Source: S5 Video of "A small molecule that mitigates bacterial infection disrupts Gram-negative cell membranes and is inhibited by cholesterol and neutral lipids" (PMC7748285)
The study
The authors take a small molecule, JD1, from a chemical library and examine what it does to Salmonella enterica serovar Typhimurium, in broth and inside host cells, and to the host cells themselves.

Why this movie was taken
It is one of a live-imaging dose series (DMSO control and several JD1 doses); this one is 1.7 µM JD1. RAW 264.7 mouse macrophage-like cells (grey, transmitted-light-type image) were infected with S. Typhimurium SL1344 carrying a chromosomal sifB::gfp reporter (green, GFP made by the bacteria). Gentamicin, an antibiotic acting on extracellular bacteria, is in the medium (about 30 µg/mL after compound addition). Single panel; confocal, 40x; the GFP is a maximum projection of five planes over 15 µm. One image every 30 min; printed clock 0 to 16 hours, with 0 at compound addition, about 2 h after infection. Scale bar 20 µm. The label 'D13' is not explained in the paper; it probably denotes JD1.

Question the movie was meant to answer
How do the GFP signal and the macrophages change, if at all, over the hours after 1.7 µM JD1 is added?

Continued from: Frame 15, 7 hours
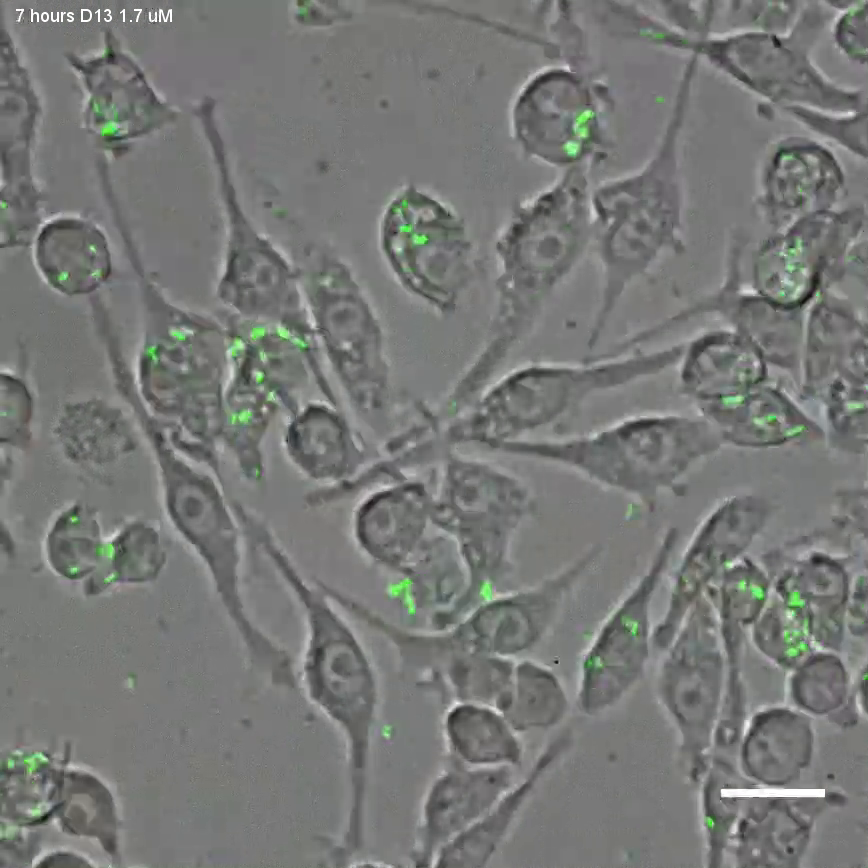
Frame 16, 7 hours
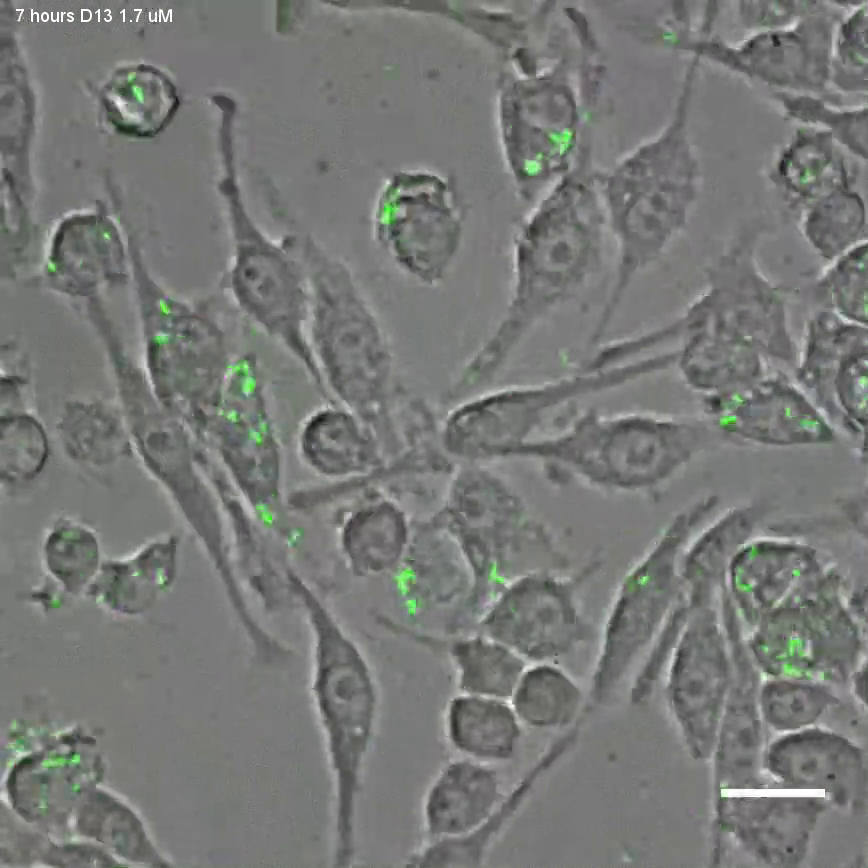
The infection is still being rearranged by host movement rather than clearly expanding. The vacuolated macrophage left of centre pulls its broad upper part into a spindle about 35 µm long, turning its arc of *sifB::gfp* foci into a column down the cell. One focus lies at or just beyond the tail tip, perhaps in a thin process or shed fragment. The infected cell near the top flattens from round with its bright cluster intact, whereas the one at upper left rounds around a refractile vacuole.

The central infected cell remains a pale sheet without a clear nucleus, its two clusters almost fixed. Loss of contents is now more plausible, but a very flat living cell remains possible. The lower-left infected cell has a ragged edge with foci apparently outside it, suggesting ruffling, overlap or early breakup.

The two infected daughters have partly separated, and one is spreading, so their renewed contact was temporary. The isolated foci between cells have disappeared from their places, consistent with loose material. Most hosts tolerate 1.7 µM JD1.

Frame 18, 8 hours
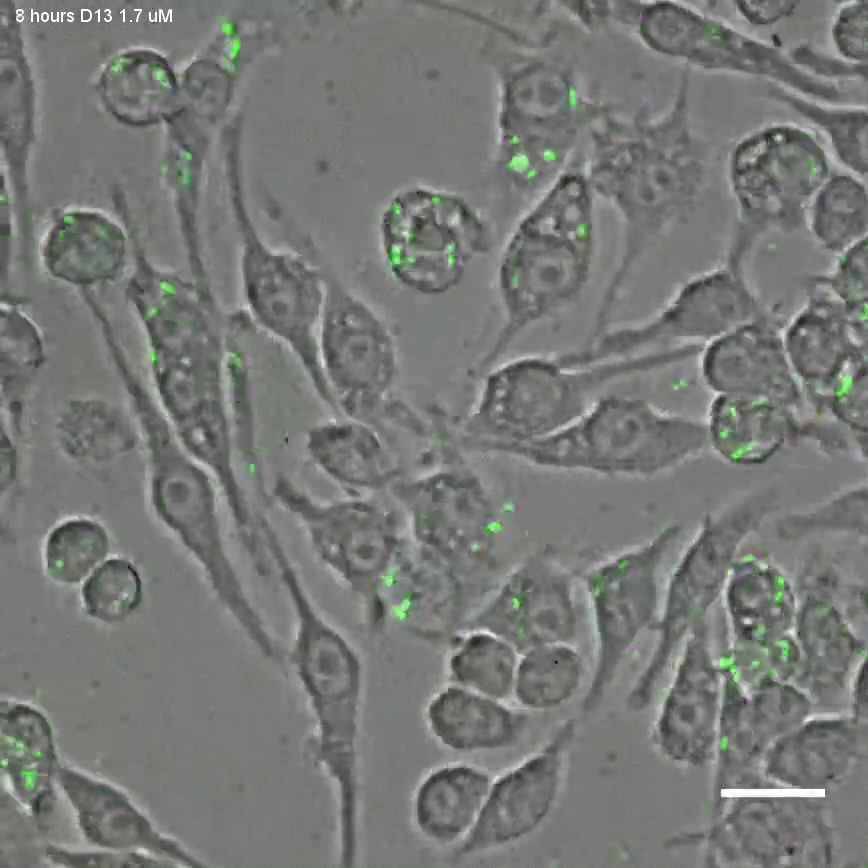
The infection is still moving with its hosts, and one infected macrophage becomes conspicuously vacuolated. The cell below the infected one near the top now holds refractile vacuoles and brighter *sifB::gfp* foci. It carried faint foci between about 3 and 6 hours, so these are probably bacteria already inside it, now brighter, grouped or better placed in depth; uptake of infected fragments is possible but not needed.

The vacuolated macrophage left of centre rounds up with its foci, then leaves its place. An elongated cell with bright foci appears toward the upper left and is probably the same cell, having crawled about 60 µm; a thin strip with weak foci may be its abandoned tail. Lysis or detachment cannot be excluded.

The lower-left cell is compact again with its foci inside, making early breakup less likely. The isolated cell at upper centre rounds and becomes vacuolated, with rods dispersed from one margin, so unpacking could explain its greater apparent load. The central pale sheet still lacks a clear nucleus, favouring loss of contents. At 1.7 µM JD1, neither general clearance nor expansion is evident.

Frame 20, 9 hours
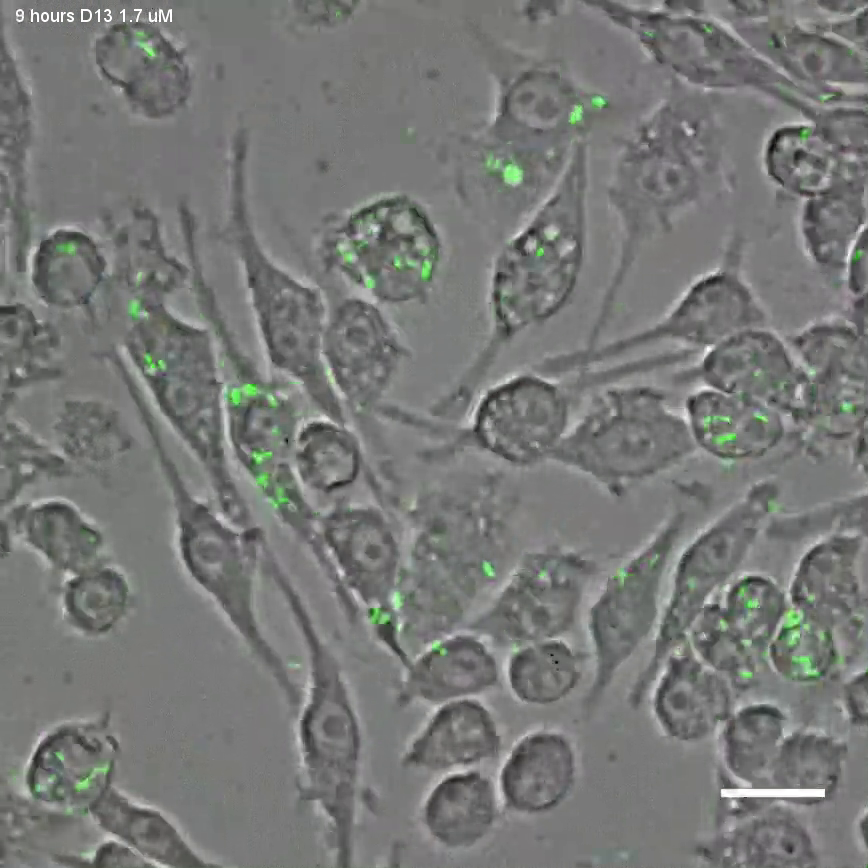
The vacuolated macrophage left of centre has returned to its former place, so lysis or detachment is unlikely. The elongated infected cell at upper left vanished within half an hour as a *sifB::gfp*-bearing body reappeared about 60 µm away, trailing a long process back along the route. The strip with weak foci was therefore probably a retained process, not an abandoned tail. The cell first spreads, showing many separate rods, then narrows with foci grouped above and below its nucleus; unpacking could again account for the apparent increase.

The rounded infected cell at upper left becomes two-lobed, with clear signal in only one lobe. This fits cytokinesis with uneven inheritance, though the lobes have not yet separated.

The isolated vacuolated cell at upper centre ruffles, then rounds with foci dispersed throughout. Near the central group, a small macrophage becomes round and hollow-looking, and a ragged body appears at upper left; either could be injury or reshaping. At 1.7 µM JD1, the signal persists without general expansion.

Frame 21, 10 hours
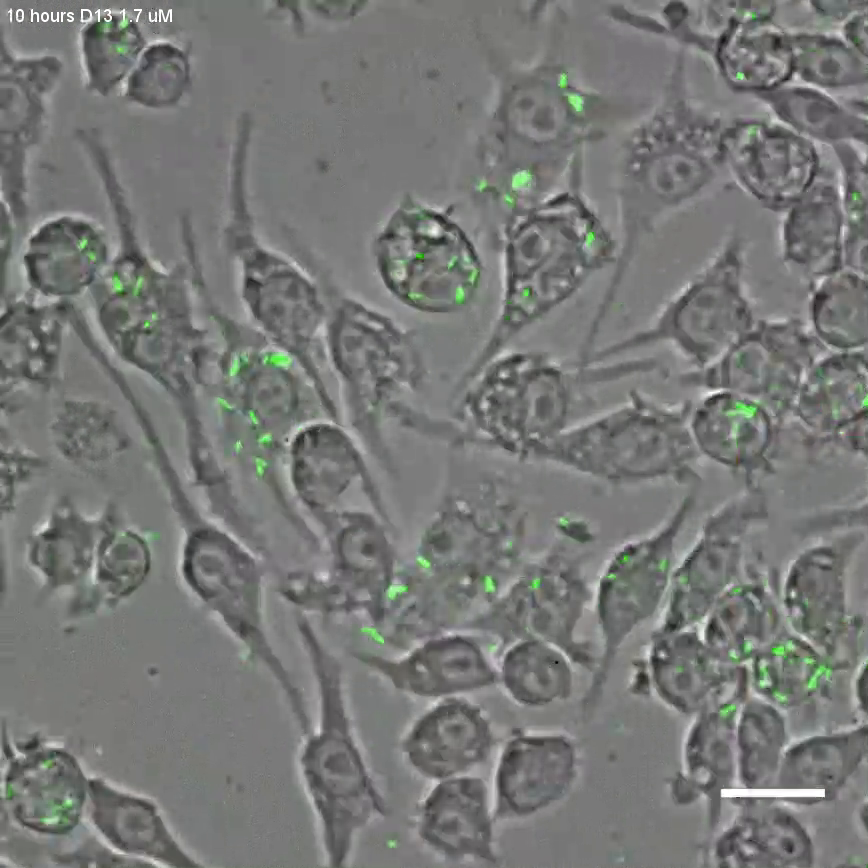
One host division is now confirmed, and it left the infection unevenly shared. The two-lobed macrophage at upper left has separated into two cells, with clear *sifB::gfp* signal in only one, so one daughter appears bacteria-poor although nothing need have been killed.

The vacuolated macrophage left of centre flattens, exposing an intact nucleus ringed by separate rods. Its tight clusters were bacteria packed together, and the spread adds no clear gain. Its tail withdraws from beside the pale sheet, apparently leaving a rod-shaped signal between cells. A small dark, GFP-bearing body nearby may be a shed fragment.

The hollow-looking cell is now larger and smooth with a tapering process, so it was reshaping, not dying. A nucleus stands out at the top of the central area, but it belongs to the granular, spread macrophage that has bordered the pale sheet since 6 hours and now covers part of it. The sheet itself shows none, so the central infected cell has probably lost its contents. Several macrophages look more vacuolated, including the infected one below the cell near the top, perhaps through macropinocytosis or stress. At 1.7 µM JD1, neither clearance nor general expansion is evident.

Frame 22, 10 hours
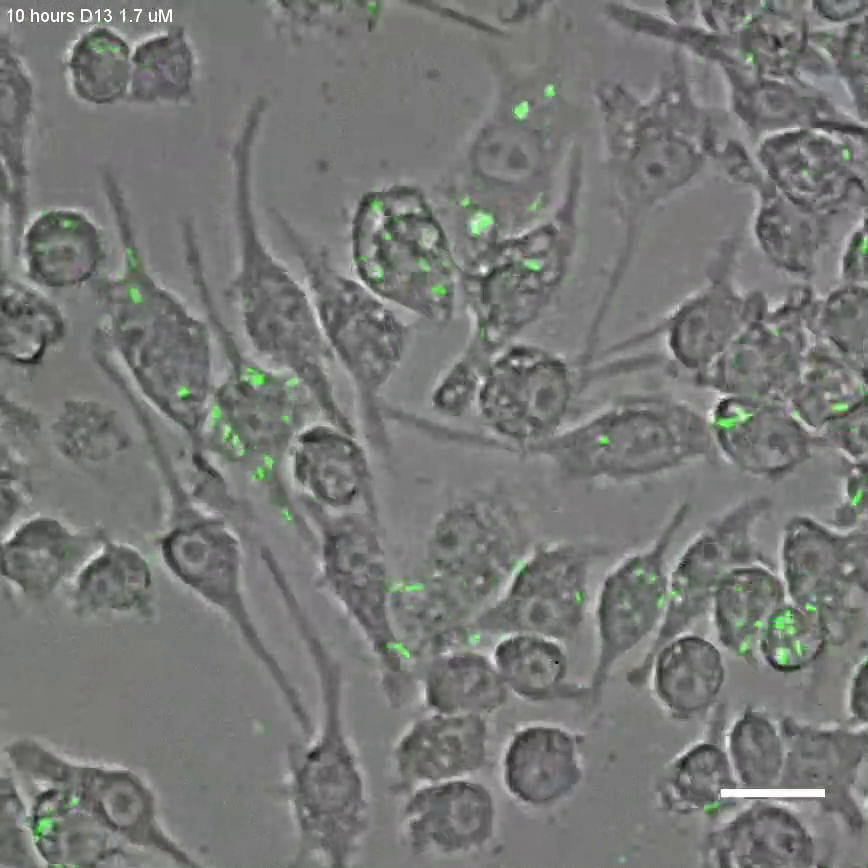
The infection is again being repacked by its hosts rather than clearly growing. The vacuolated macrophage left of centre retracts its thin sheet into a smaller, thicker body that hides its nucleus, drawing its ringed *sifB::gfp* rods into a close, side-by-side row along one margin. The lower-right infected cell rounds tightly around parallel rods, while a rounded infected cell to its upper left flattens, leaving its bacteria clustered at one edge.

The vacuolated infected cell below the one near the top narrows and pushes out a bulb full of vacuoles on a thin neck, with a small focus there. This could be a process or a fragment about to be shed, a plausible route for passing bacteria on.

The dark GFP-bearing body has gone, by uptake or drift, and a neighbour's tip now reaches the loose rod, though engulfment cannot be confirmed. The granular macrophage that covers part of the pale sheet keeps its nucleus, while the sheet still shows none of its own; its rods remain nearby, so loss of the host does not remove them. At 1.7 µM JD1, no widespread collapse is evident.

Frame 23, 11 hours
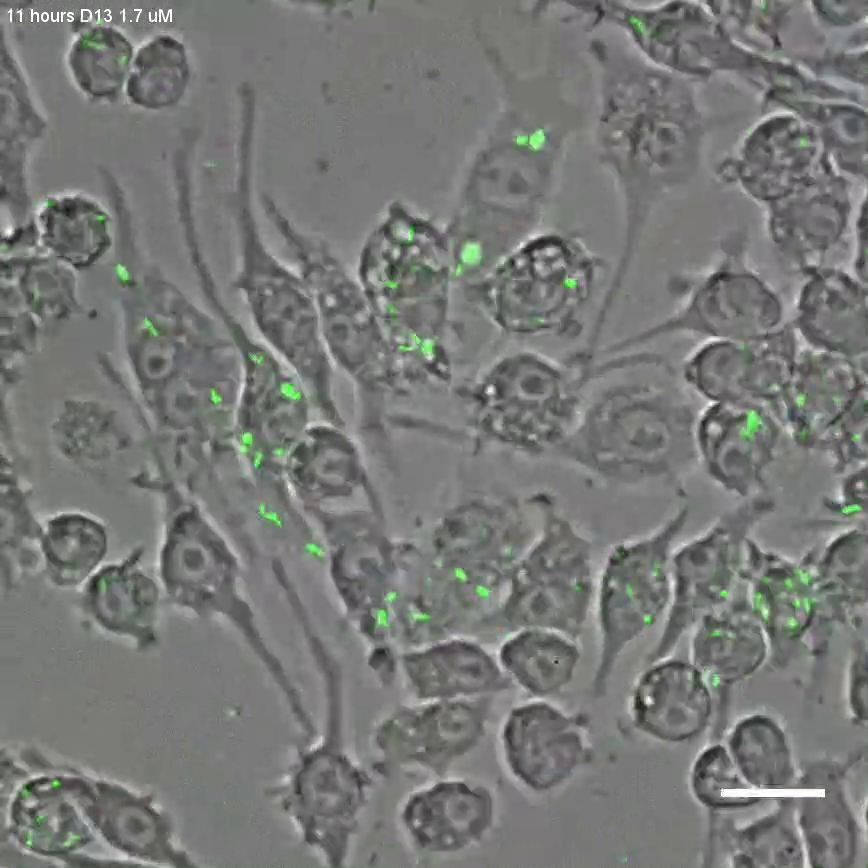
The infection is still being carried and repacked by mobile hosts, with no general gain in *sifB::gfp* signal. The vacuolated macrophage left of centre narrows into a spindle again, drawing its marginal row of rods into separate foci along its body and what is probably its tail. The lower-right cell that had rounded around parallel rods flattens into a ragged shape with its bacteria dispersed, so that rounding was neither terminal nor mitotic.

The vacuolated cell below the infected one near the top rounds up around large clear vacuoles, keeping one bright focus. Its vacuole-filled bulb is gone from its place, through retraction or shedding. The neighbouring vacuolated cell now reaches toward that site with a foci-bearing end, so uptake of the bulb is possible but unseen.

The flat macrophage right of centre no longer shows the single focus it had half an hour earlier. That focus had not been visible in the preceding frames either, so a bacterium or fragment passing through the imaged depth fits better than killing inside the cell. At 1.7 µM JD1, most hosts remain intact.

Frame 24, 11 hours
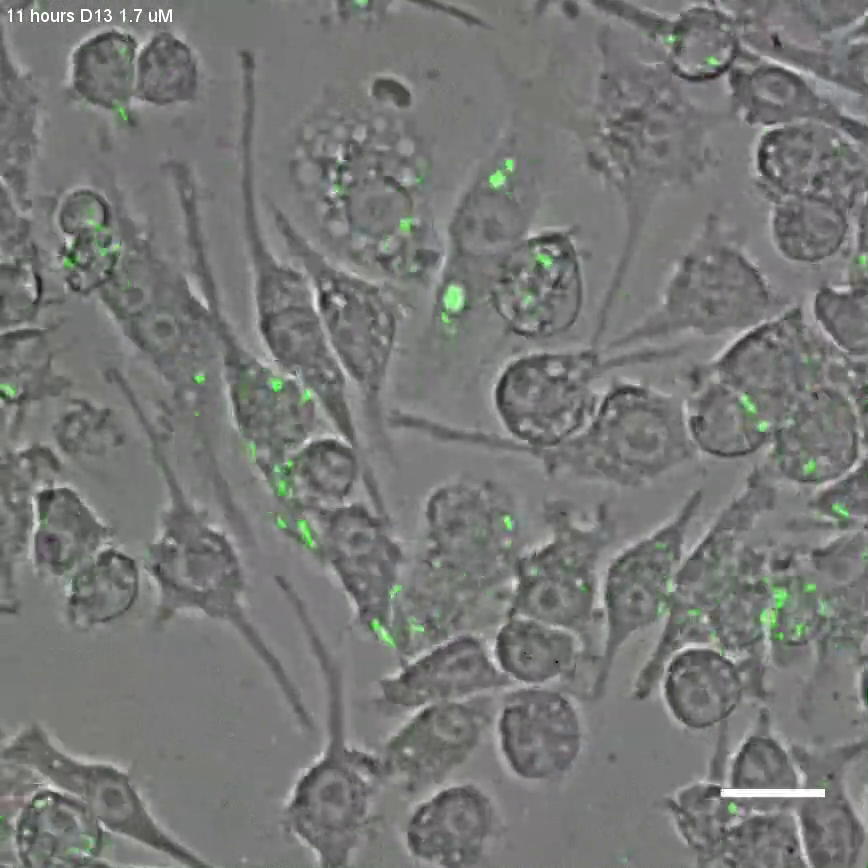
The upper-centre vacuolated macrophage flattens into a broad sheet, exposing a nucleus ringed by clear vacuoles about 3–5 µm wide, probably swollen macropinosomes or endosomes. Only a few *sifB::gfp* foci remain, and its lower-end cluster is no longer seen there. Spreading in other hosts revealed more bacteria, so this cell's load has at least not obviously grown. Dispersal, shedding or transfer could thin it; killing cannot be inferred. The intact nuclear outline argues against lysis, though such vacuolation may be stress.

The infected cell near the top narrows, parting its two clusters to about 26 µm and breaking up the upper one. The brighter, probably packed, lower cluster moves with the cell.

At left, a rounded infected macrophage is probably injured: its body crumples into a dark, granular mass holding the GFP, while a smooth sphere about 10 µm wide with little signal bulges from it. Two lobes so unlike each other suit a bleb better than division, though an overlapping neighbour is possible. The flat cell beneath it has two nuclei and a few foci of its own. At 1.7 µM JD1, bacterial signal persists without general expansion.

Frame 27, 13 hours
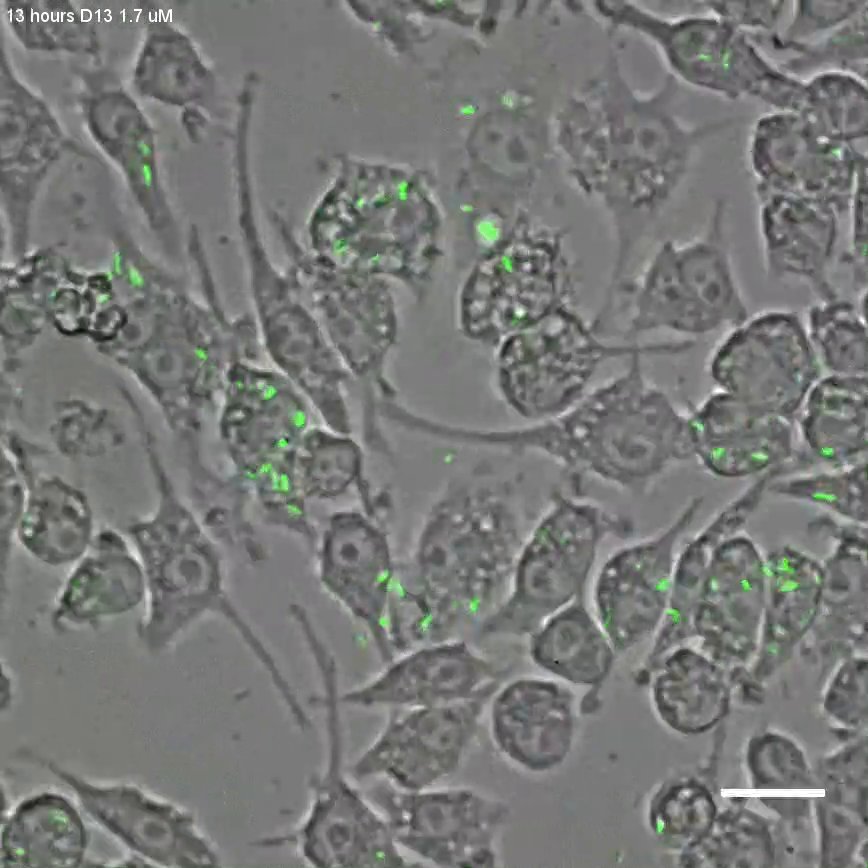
An infected macrophage at left probably dies. The crumpled cell first becomes a granular mass, then a cluster of dark-rimmed blebs. This resembles apoptotic fragmentation, though one death cannot be assigned to JD1 or infection. Its *sifB::gfp* signal largely leaves the remnant while rods lie over the edge of the adjoining flat cell. That neighbour already carried rods at this end about two hours earlier, so they may simply be its own; uptake is possible but unseen. It holds two nuclei within one outline, visible since about 4 hours. In epithelial cells, clustered *Salmonella* can block cytokinesis and leave hosts binucleate (PMC4936369); here the origin of the two nuclei was not seen.

Other hosts recover from shape changes. The upper-centre cell rounds, flattens around larger clear vacuoles, then thickens again with many foci, so its apparent thinning was not lasting loss. The vacuolated macrophage left of centre shortens and gathers its rods; some foci stay by the granular central cell, so they probably belonged to a neighbour or were left behind. The infected daughter at upper left elongates with its rods.

Vacuolation also intensifies in a neighbour with little or no clear GFP, perhaps reflecting macropinocytosis or stress rather than bacterial load. At 1.7 µM JD1, bacterial signal persists without general expansion.

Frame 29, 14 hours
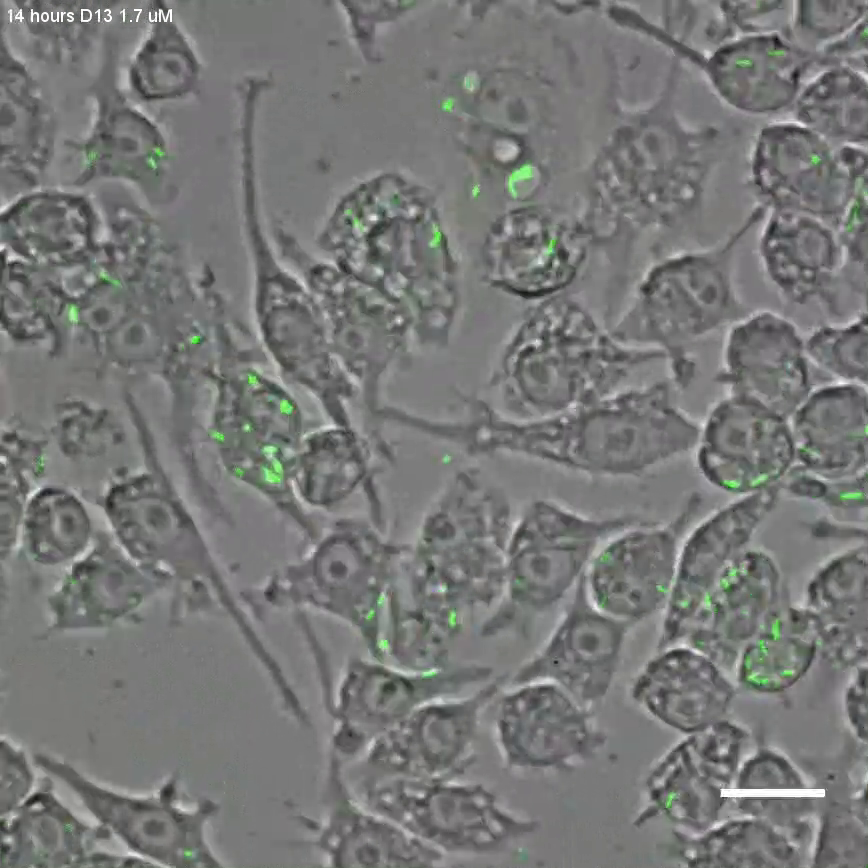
The infected macrophage near the top reveals what its brightest cluster may be: *Salmonella* at the edge of a swollen compartment. The compact *sifB::gfp* spot becomes a crescent along a clear, round body about 6–7 µm wide, with another clear body beside it. Fusion with macropinosomes or endosomes could produce this, though a bleb or a change in depth would also fit. The cell keeps its nuclear outline.

At left, the dying cell's blebs shift outward and then disappear, while rounded vacuolated neighbours occupy the site. Engulfment is plausible but unseen, as is drift. The adjoining flat cell keeps its rods around its two intact nuclei.

Below the granular central macrophage, foci now outline a smaller body without a clear nucleus, perhaps a separate cell or what is left of the central infected one. The infected daughter at upper left flattens and recompacts, moving its rods to both sides of the nucleus. The heavily vacuolated neighbour without clear GFP respreads around an intact nucleus, so its vacuolation is not yet lethal. At 1.7 µM JD1, the total signal has slipped somewhat below its level at 6–10 hours, without abrupt clearance; loss of bacteria, dimming GFP and movement could each contribute.

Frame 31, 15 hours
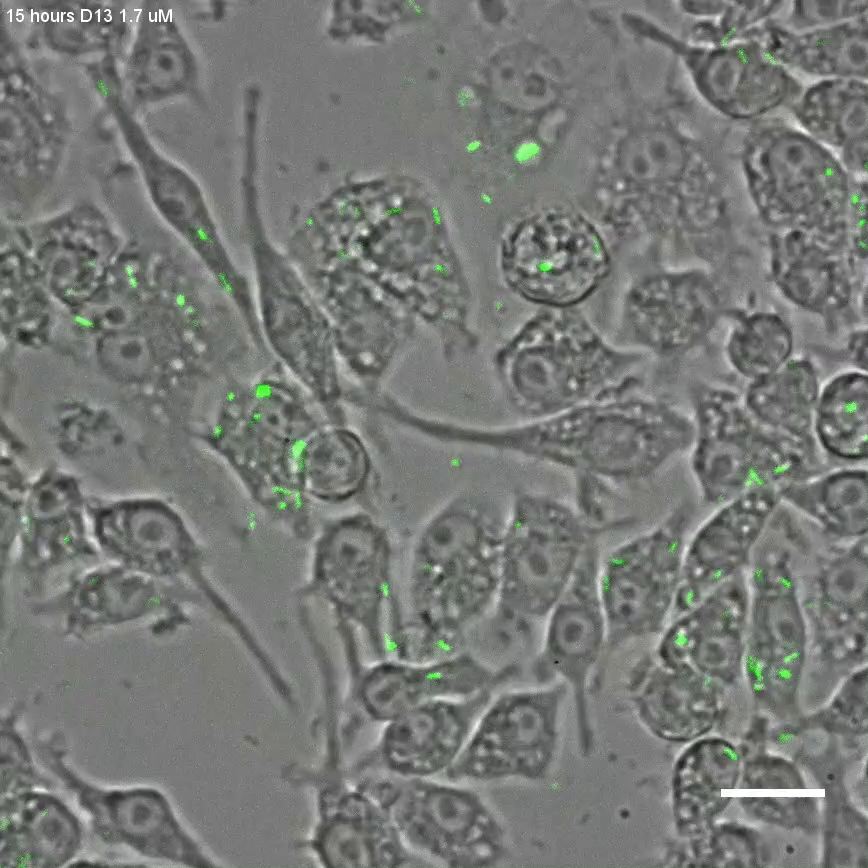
The infection is still being unpacked and repacked by moving hosts, and the swollen compartment near the top proves short-lived. Its *sifB::gfp* crescent condenses within half an hour into one compact spot, while the clear round body it outlined disappears and its neighbour becomes small and faint. A macropinosome-like compartment that shrank or fused would fit, as would a bleb or depth change, so a stable, enlarged *Salmonella* vacuole is now less likely. The host's nucleus stays sharp.

The infected daughter at upper left stretches into a spindle about 50 µm long, spacing its rods along its axis. The vacuolated macrophage left of centre rounds briefly around tight clusters, then flattens again, exposing its nucleus and separate foci. A similar respreading disperses rods at lower right.

The vacuolated infected cell below the one near the top ruffles, then rounds, packed with clear vacuoles and keeping a bright focus; stress, pre-lytic swelling or another reversible rounding are all possible. A small macrophage touching the left-centre cell also becomes smooth and round, perhaps entering mitosis. At 1.7 µM JD1, bacterial signal persists without general expansion, and most hosts stay intact.

